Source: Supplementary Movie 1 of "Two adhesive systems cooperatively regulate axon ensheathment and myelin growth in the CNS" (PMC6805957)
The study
The authors use zebrafish and mice lacking adhesion molecules that link axons and myelin, and combine live imaging with electron microscopy to test what these molecules do as oligodendrocytes form myelin.

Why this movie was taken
It follows individual myelin membranes over time in a wild-type fish, 3 days post-fertilization at the start, anaesthetised and mounted in agarose. The line is Tg(mbp:EGFP-CAAX): membrane-targeted EGFP in oligodendrocytes, shown in grey, marks their membrane and myelin sheaths. Neurons are not labelled; the movie's description says the field includes a neuronal cell body contacted by myelin membrane. Single panel: maximum intensity projection of a confocal z-stack, a detail of the anterior dorsal spinal cord in lateral view, anterior left, dorsal up. One stack every 30 min; printed clock 00:00 to 15:00 h. Scale bar 5 µm.

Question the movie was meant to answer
What happens over time to labelled oligodendrocyte membrane located at a neuronal cell body, compared with the sheaths nearby?

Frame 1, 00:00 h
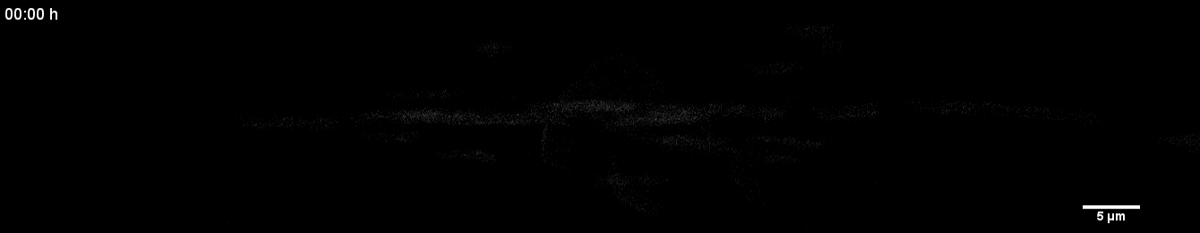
Oligodendrocytes in the dorsal spinal cord of this 3-day-old fish are in early myelination. Each extends several processes that contact axons, spread along them and wrap them in layers of membrane; compaction follows. Axons run mostly along the head-to-tail axis, so sheaths should too, and the frame shows this: membrane-targeted EGFP lies in slender, roughly parallel segments, brightest along one central tract, where overlapping sheaths probably add their signal in the projection. Dark stretches between segments could be axon not yet covered, but axons are unlabelled.

Much fainter, curved membrane departs from this pattern. A dome rises dorsal to the central tract, and thin arcs and a rounded patch lie ventral to it, bordering dark spaces about the size of a cell body. Such membrane could be lying over a neuronal soma, which would itself appear dark, though an oligodendrocyte's own cell body could also give a rounded outline; one frame cannot settle which.

Normally myelin covers axons and spares somata and most dendrites. Whether membrane never lands on the wrong target, or lands and is later withdrawn, is the issue. Adhesion molecules on axon and glia are candidates for making that distinction. The signal is low overall, consistent with thin, young membrane and early mbp promoter activity, so faint gaps are weak evidence of absence.

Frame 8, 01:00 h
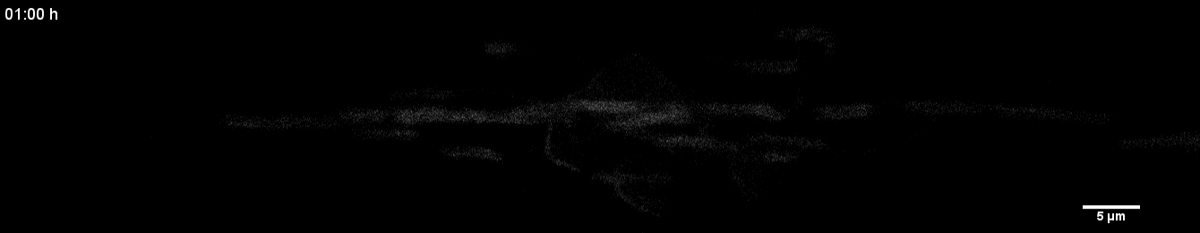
The oligodendrocytes are still adding membrane, and several sheaths lengthen along their presumed axons. The clearest case is the most posterior sheath, whose anterior end advances about 3 µm in an hour, in two similar half-hour steps, toward its neighbour. That neighbour's posterior tip and the most anterior sheath's leading end each gain only about 1 µm. Because these ends move in opposite directions, tissue drift cannot explain them. In other work, such growth comes from the innermost membrane tongue winding around the axon while layers spread sideways; that is probably happening here, but is not resolved.

At equal display gain EGFP rises across nearly all sheaths, fitting more membrane and stronger mbp-driven expression, although a shift in focus could contribute.

The curved membrane is not withdrawn. The dorsal dome persists, and the ventral arc sharpens and lengthens around its dark space, as membrane spreading over a rounded surface, perhaps a soma, would. Any correction of mistargeting has therefore not begun visibly.

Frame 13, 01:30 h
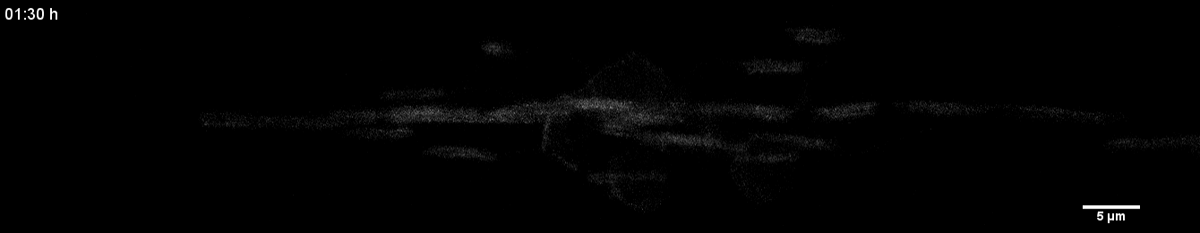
The two membrane populations start to behave differently here, though weakly. Along the axonal tract, oligodendrocytes keep extending sheaths: the most anterior sheath's leading end advances about 2 µm in half an hour, faster than before. The whole field moved anteriorly by only about 0.3-0.4 µm, so most of this advance is growth, although the tip is faint. The posterior sheath's anterior end gains at most about 1 µm, part of it drift, so its earlier spurt has slowed. Each sheath evidently grows at its own pace.

The ventral arc around the dark, soma-sized space does not keep growing. Its lower limb dims and a gap of under 1 µm opens at the bend, while the limb anchored to the tract holds. Membrane there may be thinning or remodelling, but signal this low could break up from noise or focus, so this is not yet retraction. The dorsal dome and ventral patch persist, so oligodendrocyte membrane still borders the possible somata.

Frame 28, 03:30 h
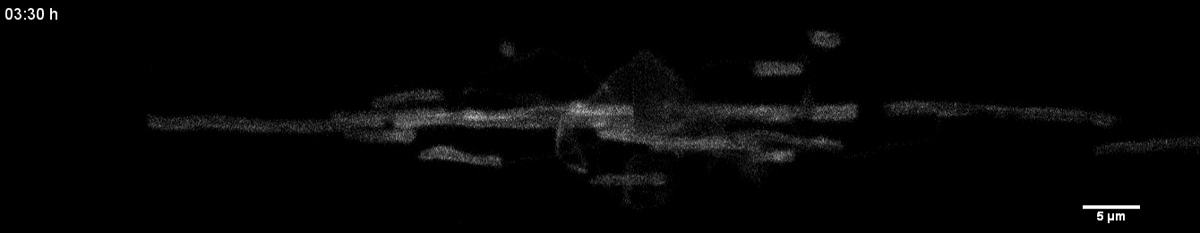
The oligodendrocytes now treat their membrane in two ways. Along the axonal tract they keep building: EGFP rises in most sheaths, and the most anterior sheath's leading end advances about 4.5 µm in two hours, slowly at first and then at roughly 1.5 µm or more per half hour after 02:30. Most other sheath ends move far less, so drift cannot explain it.

Off the tract, the fate of membrane varies. Beneath the more posterior ventral sheaths, a rounded patch tapers by 02:30 and shrinks to a small wedge beside its sheath, while neighbouring EGFP strengthens. Fading signal is therefore an unlikely cause; the oligodendrocyte is probably withdrawing this membrane, although its target is unlabelled.

The dorsal dome brightens, and thin processes can now be traced from its shoulders, one curving posteriorly to a short dorsal segment and one anteriorly to a faint dorsal spot. It is therefore most likely the oligodendrocyte's own cell body, which this reporter also outlines, rather than membrane covering a neuron. The straight cut through its base is an image seam, not a sheath end. The ventral arc is continuous again, so the earlier gap was not lasting retraction.

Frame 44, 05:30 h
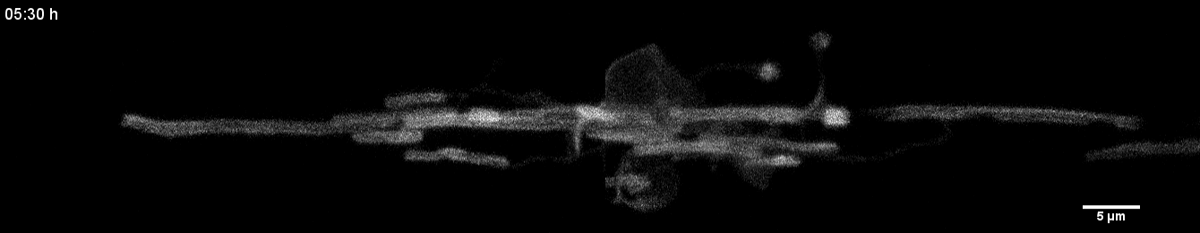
The oligodendrocytes are now pruning short sheaths, on the tract and off it, while membrane at the presumed ventral soma grows. Dorsal to the tract, two isolated segments shrink stepwise, one from about 4 to 1.6 µm, and both round up into knobs on thin processes; a third faint spot disappears by 05:00, leaving a short branch of its process. On the tract itself, the short segment between two longer posterior sheaths contracts from about 3.7 to 2 µm and brightens. Gathering EGFP points to retraction rather than fading. In other zebrafish work most early ensheathments are lost (PMC10198724), and local calcium transients predict whether a sheath grows or retracts (PMC10767123); calcium cannot be seen here.

Ventrally, a short sheath pulls back from about 6.5 to 4 µm, mainly at its posterior end, just as the rounded membrane it crosses broadens to about 6 µm and brightens, with a clear rim. Membrane probably spreads over a soma, possibly drawing on that sheath. An image seam makes the ventral arc's late shortening uncertain.

One retracting dorsal segment stays tethered to the dome, as expected if the dome is their oligodendrocyte's cell body. Long sheaths still grow: the most anterior gains about 2 µm, mostly between 04:30 and 05:00.

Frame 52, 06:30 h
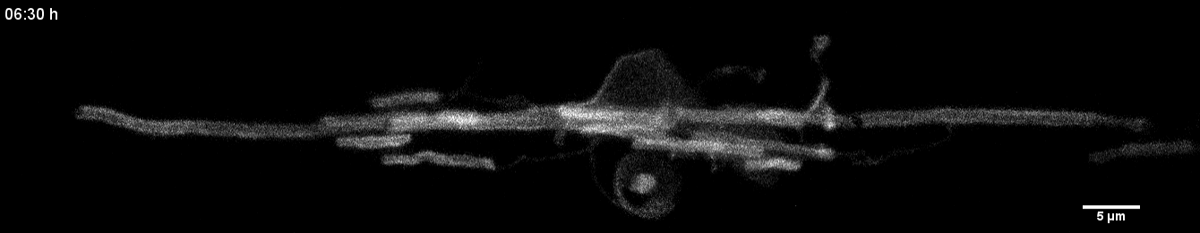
The oligodendrocyte is clearing one off-tract membrane sheet while another becomes more complete. The broad ventral arc that hung beside the tract since the start is gone by 06:00 to 06:30, leaving only a small stub on the tract. An image seam hid part of it at 05:30, but its signal stays low afterwards, so the loss is real. A separate thin process, about 2.5 µm more posterior, now runs clearly from the ventral sheaths to the ventral ring.

The short ventral sheath crossing the presumed soma is collapsing: it shortens from about 4 to 3.5 µm, then rounds into a 2.4 µm knob by 06:30. The surrounding membrane does not follow. Its rim outlines a nearly complete ring about 6 µm across, as expected for membrane covering a rounded surface; the withdrawn sheath might feed it, but no transfer is resolved.

Pruning continues elsewhere. One dorsal knob disperses into a faint process still joined to the dome, and the short segment on the posterior tract shrinks to a remnant about 1 µm across.

The most anterior sheath's leading end advances about 4 µm, of which roughly 1 µm is local displacement shared with its neighbours. The posterior sheath also extends toward the shrinking segment, perhaps taking up freed axon.

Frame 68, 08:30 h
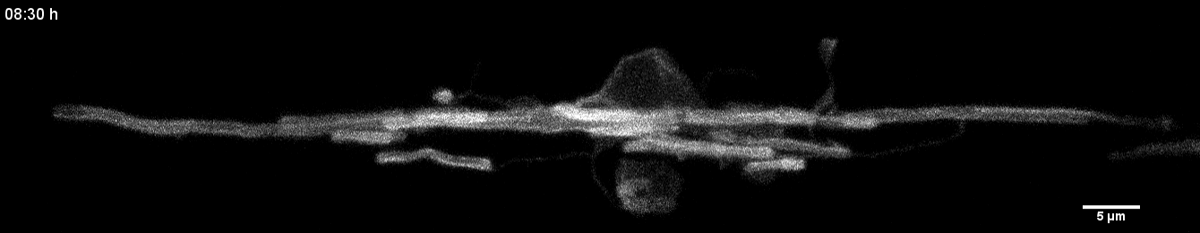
The short sheath crossing the presumed ventral soma has nearly finished collapsing. Its knob narrows, shifts anteriorly toward the rim, and by 08:30 spreads into diffuse EGFP there. Its membrane may be merging with the surrounding layer or being taken back, but the projection cannot tell. The covering itself stays roughly 5.5 µm wide; its anterior rim sharpens, then blurs by 08:30 as signal evens out, so losing the sheath has not uncovered the soma.

Two other short segments disappear as sheaths. Dorsal to the anterior tract, one that had been stable collapses faster, from about 5.5 to 2 µm within an hour. Mainly its anterior end is drawn toward the attached process, as expected of active retraction, and a small knob remains. On the posterior tract, the last of the shrinking segment leaves the tract as a bright knob appears on the dorsal process beside it by 07:00; that knob is gone by 08:00. The oligodendrocyte probably drew the collapsed membrane up this process and absorbed it.

Long sheaths keep growing. The most anterior gains about 2 µm, its overlapping neighbour 3.5 to 4 µm, and the gap where the posterior segment collapsed closes by 07:00, so surviving sheaths probably take over its axon. Posterior structures share roughly 1 µm of posterior displacement, so tip shifts there are weak evidence of growth.

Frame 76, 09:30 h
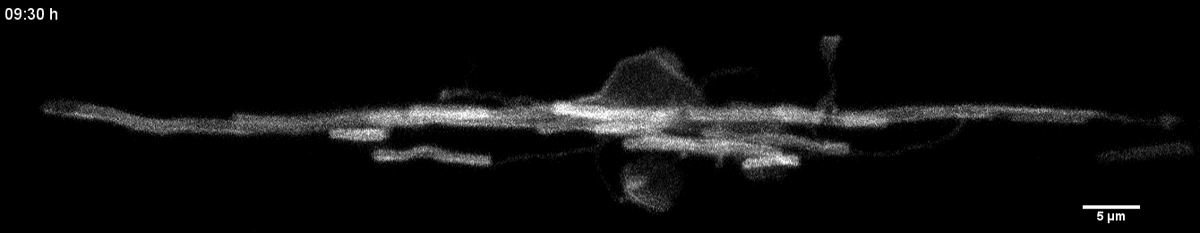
Oligodendrocytes are finishing one withdrawal and redirecting growth toward axons already being myelinated. The knob left by the short segment dorsal to the anterior tract disappears within half an hour, leaving only a thin process. Neighbouring sheaths keep their EGFP, so its membrane was probably absorbed into that process rather than bleached. The short sheath just ventral to the anterior tract also loses about 1.4 µm, all at its posterior end, which becomes blunt while its anterior end holds. It may be early pruning or just remodelling of that edge.

Meanwhile the sheath overlapping the most anterior one gains about 4 µm, mostly before 09:00. The most anterior sheath gains only about 1 µm, so growth still differs between sheaths.

On the presumed ventral soma, diffuse EGFP gathers again into a bright patch at the anterior rim, and the covering narrows slightly, from roughly 6 to 5 µm. Its membrane is therefore still rearranging and may be starting to withdraw, but the change is near the measurement limit. The dorsal dome persists essentially unchanged.

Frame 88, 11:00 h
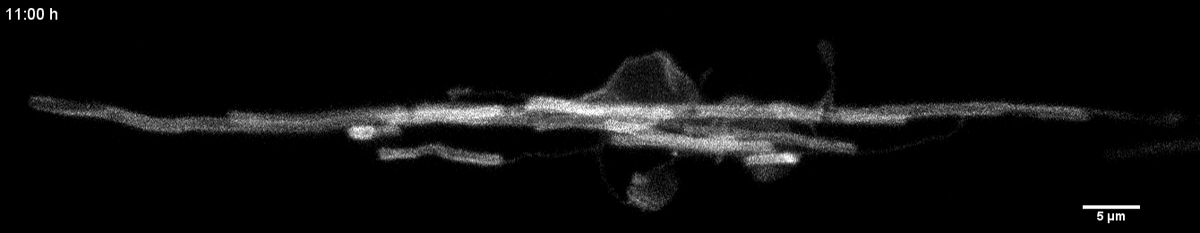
The oligodendrocyte is now probably withdrawing membrane from the presumed ventral soma. The covering narrows from about 5 to 4.5 µm and loses roughly a quarter of its projected area by 11:00. By 10:30 its dorsal-anterior part has pulled back and the bright patch is condensed into a small knob at the remaining margin. Resorption or a slide across the soma would both fit. A thin process still joins the covering's anterior-ventral edge, and a second faint strand now links its dorsal edge to the ventral sheaths; either could be a route for retrieval.

The short sheath ventral to the anterior tract was indeed being pruned: it shrinks steadily from about 5 to 2.5 µm, ending as a bright knob with a faint tail posteriorly, while its neighbour keeps its length. The thin process left by a collapsed dorsal segment is also withdrawn, shortening abruptly to a stub on the dome between 10:30 and 11:00. It is pulled back to the dome, as expected if that is the oligodendrocyte's cell body.

On the tract, growth continues. The bright sheath beside the dome extends about 2.4 µm anteriorly, and another, further posterior, gains nearly 2 µm posteriorly, mostly after 10:00. The most anterior sheath gains only about 1 µm.

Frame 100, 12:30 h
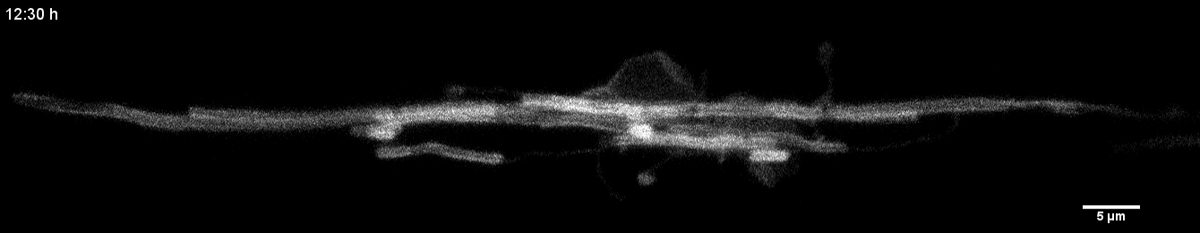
The oligodendrocyte has now withdrawn nearly all visible membrane from the presumed ventral soma, in about an hour and a half after a slow start. The covering shrinks from about 4.5 to 3 µm by 11:30. By 12:00 it has split into a knob hanging from the ventral sheaths by a thin process and a small remnant on the ventral arc. By 12:30 only the knob and faint arc remain. The arc is thus a process rather than a soma rim, and membrane is probably being drawn toward both attachments. Neighbouring sheaths lose only about a sixth of their EGFP, so bleaching is an unlikely cause.

Off-tract membrane does not all leave together: the wedge beneath the posterior ventral sheath lengthens ventrally until 12:00, then shortens again, while the covering is being removed.

Axonal sheaths are pruned too: a segment beneath the dome shortens from about 4 to 1.8 µm into a bright knob, and the posterior ventral sheath loses about 1 µm. Long sheaths continue growing; the most anterior gains about 1.5 µm, its overlapping neighbour about 3.5 µm. The dome, probably the oligodendrocyte's cell body, is unchanged.

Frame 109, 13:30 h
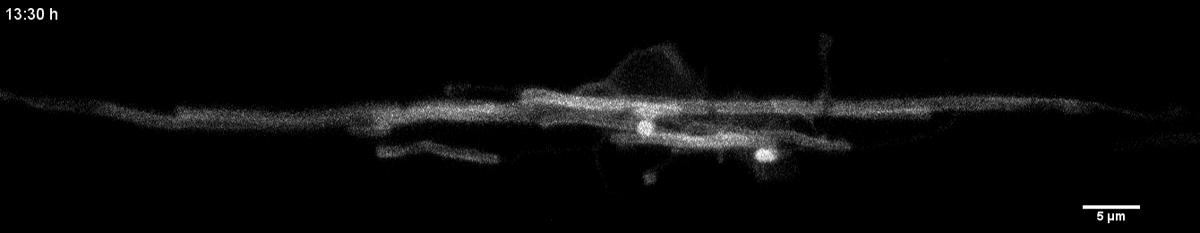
The oligodendrocytes are completing another round of pruning, while the presumed ventral soma stays clear. The short posterior ventral sheath collapses from about 3.4 to 2 µm, mostly before 13:00 and mainly at its posterior end, then condenses into a bright knob. The wedge of membrane beneath it becomes fainter and more diffuse but remains, so sheath and off-axon membrane do not disappear in step. The segment beneath the dome also rounds up, from about 1.9 to 1.3 µm. The knob ventral to the anterior tract loses its bright core, probably through resorption into its process.

On the ventral soma, only the small knob and faint arc persist; no membrane spreads back in this hour. The dorsal dome, probably the oligodendrocyte's own cell body, changes outline slightly but keeps its extent.

Long sheaths keep growing. The most anterior gains at least 1 µm before its tip leaves the field, its overlapping neighbour about 1.3 µm, and a posterior sheath about 1.4 µm posteriorly, mostly after 13:00. Withdrawal therefore remains local.

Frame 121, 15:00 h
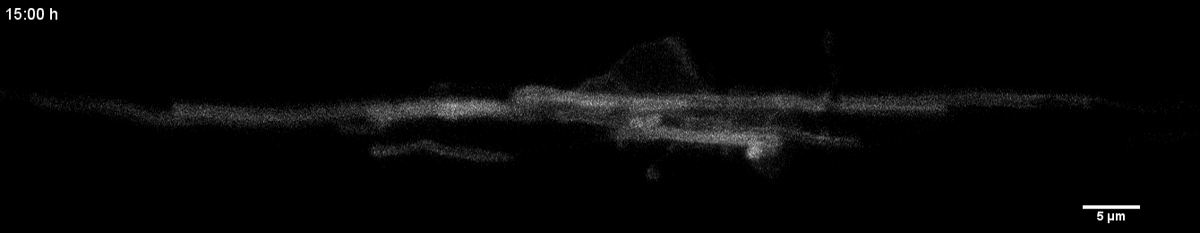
The oligodendrocyte has not recovered the presumed ventral soma: the knob there persists, dimmer, and the already faint arc is lost from view. Some remnants of collapsed sheaths are probably still being taken back. The knob beneath the dome loses its bright core by 14:00, dimming faster than its neighbours in that half hour, remains joined to the tract by a short stalk, and is only slightly brighter than its surroundings by 15:00. The posterior ventral knob shrinks slightly, to about 1.4 µm, and shifts nearly 1 µm anteriorly, but it dims only in step with nearby sheaths and is still the brightest spot at the end, so its resorption is not shown. EGFP falls by roughly 40% in sheaths across the field, probably from bleaching or focus.

A diffuse wedge of membrane still lies beneath the posterior ventral sheath, so not all off-tract membrane has gone. The dome, probably the oligodendrocyte's cell body, keeps its extent to the end.

Growth continues selectively. The sheath ventral to the anterior tract lengthens by about 1.3 µm, at both ends, and a posterior tract sheath gains a similar amount. The anterior overlapping sheath adds little more.

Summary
Oligodendrocytes send out processes, spread membrane along axons, and then keep or withdraw each contact. EGFP-CAAX shows both outcomes side by side in this wild-type spinal cord. From 00:00 to 15:00 h, long sheaths on the axonal tract lengthened at their own pace. The most anterior one gained roughly 10 µm between 03:30 and 11:00. Several short sheaths did the opposite, shortening within hours into bright knobs on thin processes. One, on the posterior tract, collapsed between 03:30 and 06:30, and the gap it left closed by 07:00. Some knobs then vanished, as expected if the cell takes the membrane back.

Off the tract, a broad ventral sheet was lost between 05:00 and 06:30. Membrane over a presumed ventral soma spread to about 6 µm by 06:30, and the short sheath crossing it collapsed by 08:30. The covering then narrowed, to about 4.5 µm at 11:00, and by 12:30 only a knob and a faint process remained. A dorsal dome persisted throughout; thin processes left its shoulders for short dorsal segments, so it is probably the oligodendrocyte's own cell body. Overall signal rose until about 10:00; its later fall probably reflects bleaching or focus.

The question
The movie answers this partly. Oligodendrocyte membrane at the presumed ventral soma first expanded, then was withdrawn and did not return: it is broad at 08:30, smaller at 11:00 and reduced to a knob at 15:00, with most of the loss between 11:00 and 12:30. Nearby long sheaths persisted and many grew, so fading or focus cannot explain this local loss. In this fish, then, such membrane can land off-target and later be removed. Other work agrees: in wild-type zebrafish, 11 of 13 wrapped cell-body profiles seen at 4 days were gone by 8 days (PMC5912901).

The contrast is incomplete, because short sheaths also retracted. Neurons are unlabelled, so the soma is not confirmed, and one wild-type field cannot test the role of adhesion molecules.

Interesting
First, the short sheath crossing the ventral covering collapsed (05:30 to 08:30) before the covering withdrew. Losing an axonal anchor might destabilise off-target membrane. The order is fairly secure, the causal link speculative, as is the idea that this sheath lay on an axon. Laser-severing single sheaths beside labelled somata would test it.

Second, short sheaths collapsed while neighbouring long ones grew. The oligodendrocyte might reallocate membrane, or poorly adhering sheaths might simply fail. In other work, single oligodendrocytes form, grow and retract different sheaths at the same time, including from cell bodies (PMC6912162). Here, processes link some pruned dorsal segments to the dome, but whether the long sheaths share that cell is not traced. Photoconvertible membrane protein in a collapsing sheath could show where its membrane goes, and calcium imaging could show whether transients precede collapse.

Third, off-tract membrane had different fates. One sheet vanished by 06:30 and the ventral covering by 12:30, whereas a posterior patch shrank to a wedge by 03:30, fluctuated, and still remained, faint, at 15:00. Different targets might release membrane at different rates. The difference in timing is clear, the targets are not. A neuronal reporter with an oligodendrocyte nuclear marker, or correlative electron microscopy, would identify them and check the identity of the dome.

